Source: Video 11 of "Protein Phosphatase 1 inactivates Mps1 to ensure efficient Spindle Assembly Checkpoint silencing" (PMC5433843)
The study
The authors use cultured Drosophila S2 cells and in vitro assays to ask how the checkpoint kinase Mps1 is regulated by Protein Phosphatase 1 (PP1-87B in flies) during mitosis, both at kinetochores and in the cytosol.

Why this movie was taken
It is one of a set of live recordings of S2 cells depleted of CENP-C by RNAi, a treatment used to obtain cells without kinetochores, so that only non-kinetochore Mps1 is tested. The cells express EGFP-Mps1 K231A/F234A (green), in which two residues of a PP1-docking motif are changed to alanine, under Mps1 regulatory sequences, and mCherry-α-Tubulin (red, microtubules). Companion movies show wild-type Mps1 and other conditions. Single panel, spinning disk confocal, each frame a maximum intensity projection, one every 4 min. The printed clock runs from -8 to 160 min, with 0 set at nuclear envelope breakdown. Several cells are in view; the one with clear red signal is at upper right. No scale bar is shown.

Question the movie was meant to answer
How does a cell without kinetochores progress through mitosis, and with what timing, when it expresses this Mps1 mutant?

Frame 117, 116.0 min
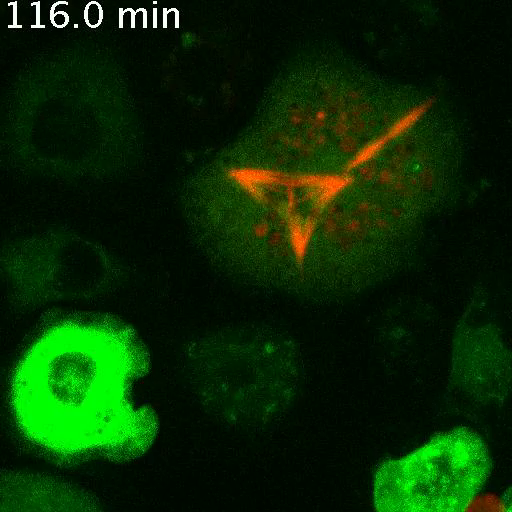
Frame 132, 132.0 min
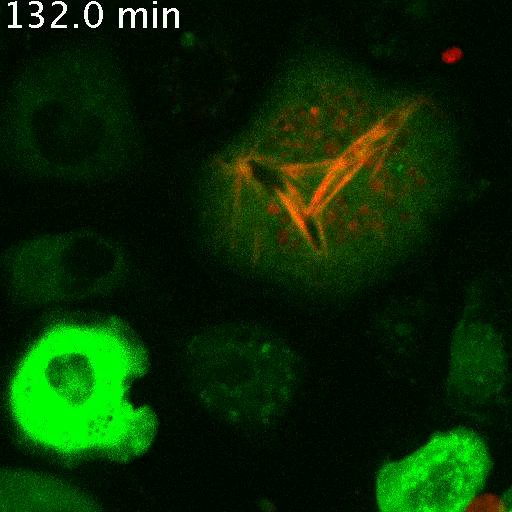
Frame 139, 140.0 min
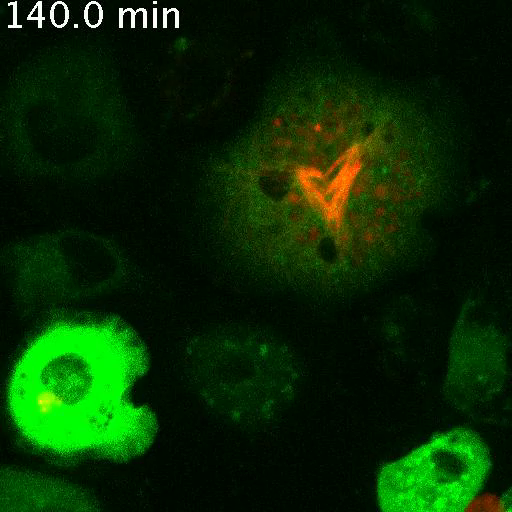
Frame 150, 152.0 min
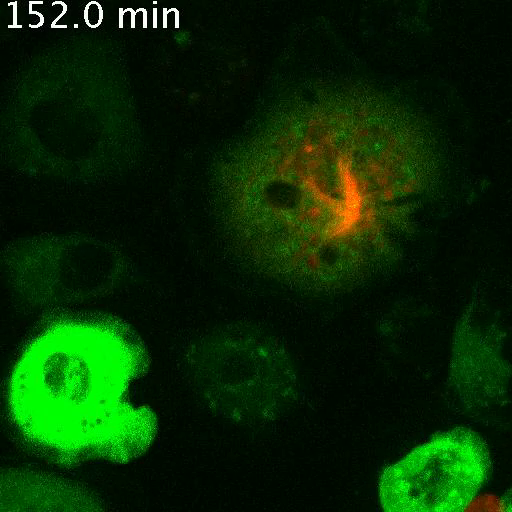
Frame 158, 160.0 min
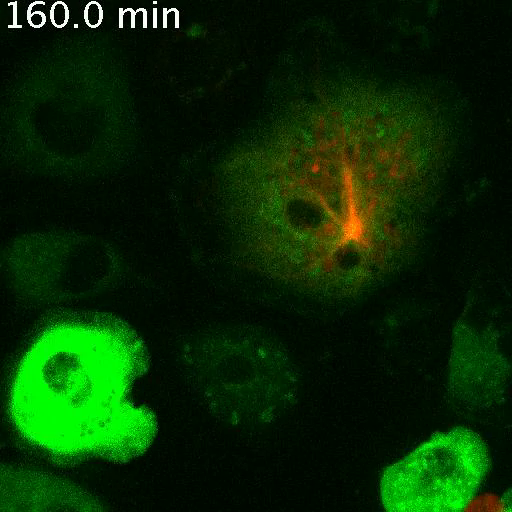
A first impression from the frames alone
Mps1 signal on microtubule bundles rises relative to tubulin at mitotic exit. Seen: during the arrest the dense pole bundles are almost pure tubulin signal, with Mps1 mostly a diffuse cloud. From about 124-128 min, before the masses are distinct, the bundles carry clearly more EGFP-Mps1, and the midzone stays rich in it to 160 min. Inference: falling Cdk1 activity or recruitment by a midzone protein may switch Mps1 onto microtubules. This could sequester it from checkpoint substrates or give it a midzone role. Tubulin bleaching, denser packing or local cell thickening could mimic part of the change.

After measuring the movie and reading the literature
Bundles look greener mainly because red fades
In the one dividing fly cell of this movie, microtubule bundles seem to gain a checkpoint kinase as the cell leaves mitosis, but the kinase was already around them during the arrest and the early colour change comes mostly from the tubulin signal thinning out.

Missing tests first: no EGFP-alone cell, raw stack or Cdk1/Feo perturbation is available, so mechanism is untested. The claim rests on one cell.

The first reader saw bundles go from red to orange as a kinetochore-null cell left a two-hour arrest, and proposed that Mps1 moves onto microtubules. The colour change is real: the green-to-red excess ratio rises from about 0.19 to 0.25 by 132 min. Its cause is mostly red. Bundle EGFP stays at 79-81 units from 88 to 132 min, while bundle tubulin falls from about 195 to 170 as the spindle frays. At equal, unsaturated tubulin, EGFP relative to nearby cytoplasm is 1.42-1.56 before and 1.40-1.51 at 124-132 min.

The starting point was also misread. With the green channel alone, the pole bundles stand out throughout the arrest, about 1.6-fold above adjacent cytoplasm. This is not tubulin bleed-through.

After 140 min the dense midzone becomes greener (1.59-1.73). This does not survive all methods: excluding nuclei and the dense interior gives 1.41-1.46. Filament-scale covariation is no higher than in the arrest; only coarse covariation rises. Displaced masks can exceed the observed late ratio. That fits a broad cloud in a compacting cell centre, which is inference.

Evidence against this reading: filament-scale covariation rises briefly at 128 and 132 min (0.12 to 0.17), the a check bundle/ring ratio creeps up to 1.78, and Video 8 (same mutant, kinetochores present) has a visible green line on the central spindle at 185 min, although its matched ratio does not rise.

Replication: 0 of 5 other movies shows a robust matched-tubulin rise. Video 10 (wild type) reads 1.17 at the debris-free exit frames against 1.13-1.18 before; its later frames carry debris and I withdraw my earlier use of them. Video 12 is inconsistent and Video 13 shows a weak rise. Video 6 was measured only as core against ring: no visible midzone signal and a very small rise.

The source paper prints this cell in Fig 5C only to 128 min, plots timing in 5D and shows expression in Fig 5-S1; the passages read describe no spindle or midzone Mps1. The nearest opened paper, PMC2761730, shows GFP-Mps1 in fly embryos and oocytes but not this transition.

Verdict: the ratio rise is confirmed in 1 of 1 cell; early recruitment is not supported; late enrichment is unresolved and probably geometric. Low interest.

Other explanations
1) Mps1 switched onto microtubules at exit by falling Cdk1 or a midzone protein. For: ratio rise, fine-slope rise at 128-132 in 2 time points, Video 8 green line in 1 cell, low spindle EGFP contrast just after NEB compared with prophase in Videos 10 and 13. Against: flat bundle EGFP at onset; no matched-tubulin rise at 124-132; no rise in thin bundles; no robust rise in 5 other movies. About 12%. 
2) mCherry bleaching. Total tubulin flat at 1.67-1.72 million from 76 to 136 min, then 1.43-1.54 million from 140. Against for the early part; may contribute late. Under 5% early, 10% late. 
3) Red-to-green bleed-through. Tubulin-only cells give slopes of mostly 0.00-0.06, occasionally 0.09, against 0.08-0.22 here. Against; and it would not change with time. Under 5%. 
4) Saturation and codec. Red saturation feeds the early ratio change; a block artefact is visible in Video 10 frame 41. Contributory, not the sole cause.

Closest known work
PMC2761730 (opened) is the nearest: live GFP-Mps1 in fly embryos and oocytes. Same: fluorescent Drosophila Mps1 outside kinetochores (signal around chromosomes in normoxia; meiotic-spindle foci and ooplasmic filaments under hypoxia). Differs: not S2 cells, and the passages do not measure bundles at mitotic exit. PMC5433843 (source, opened): same cell, timing only. PMC6119859 (review, opened): passages returned describe no midzone pool. PMC1894651 (not opened; abstract): Polo::GFP moves to the fly midzone after anaphase onset, via Feo/Klp3A; a different kinase. PMC6446832 (not opened; abstract): Cdk1 and PP2A-B55 control human Mps1 at kinetochores; a lead only. Left as new: spindle-region EGFP-Mps1 in this one arrested cell, which is minor and uncontrolled.

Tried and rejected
Withdrawn from my first draft: the Video 10 slope climb to 0.31-0.39 as support. A bright red-and-green debris particle is in or next to the measured region in most late frames; my automatic debris mask caught none of it (deb0), so I disregard 36 min and all frames from 44 min. Also withdrawn: calling the late gain "genuine", since it is mask-dependent (a check against 43). Rejected: the 160 min ring ratio of 2.95 (ring probably overlaps a nucleus). Uncorrected prophase and telophase ratios in a check may be inflated by nuclei counted as background. Video 8 lower cell: tubulin too dim. Duplicate frames, bleaching and bleed-through tested. The matched measure does find a visible case: the high prophase aster ratios before NEB.

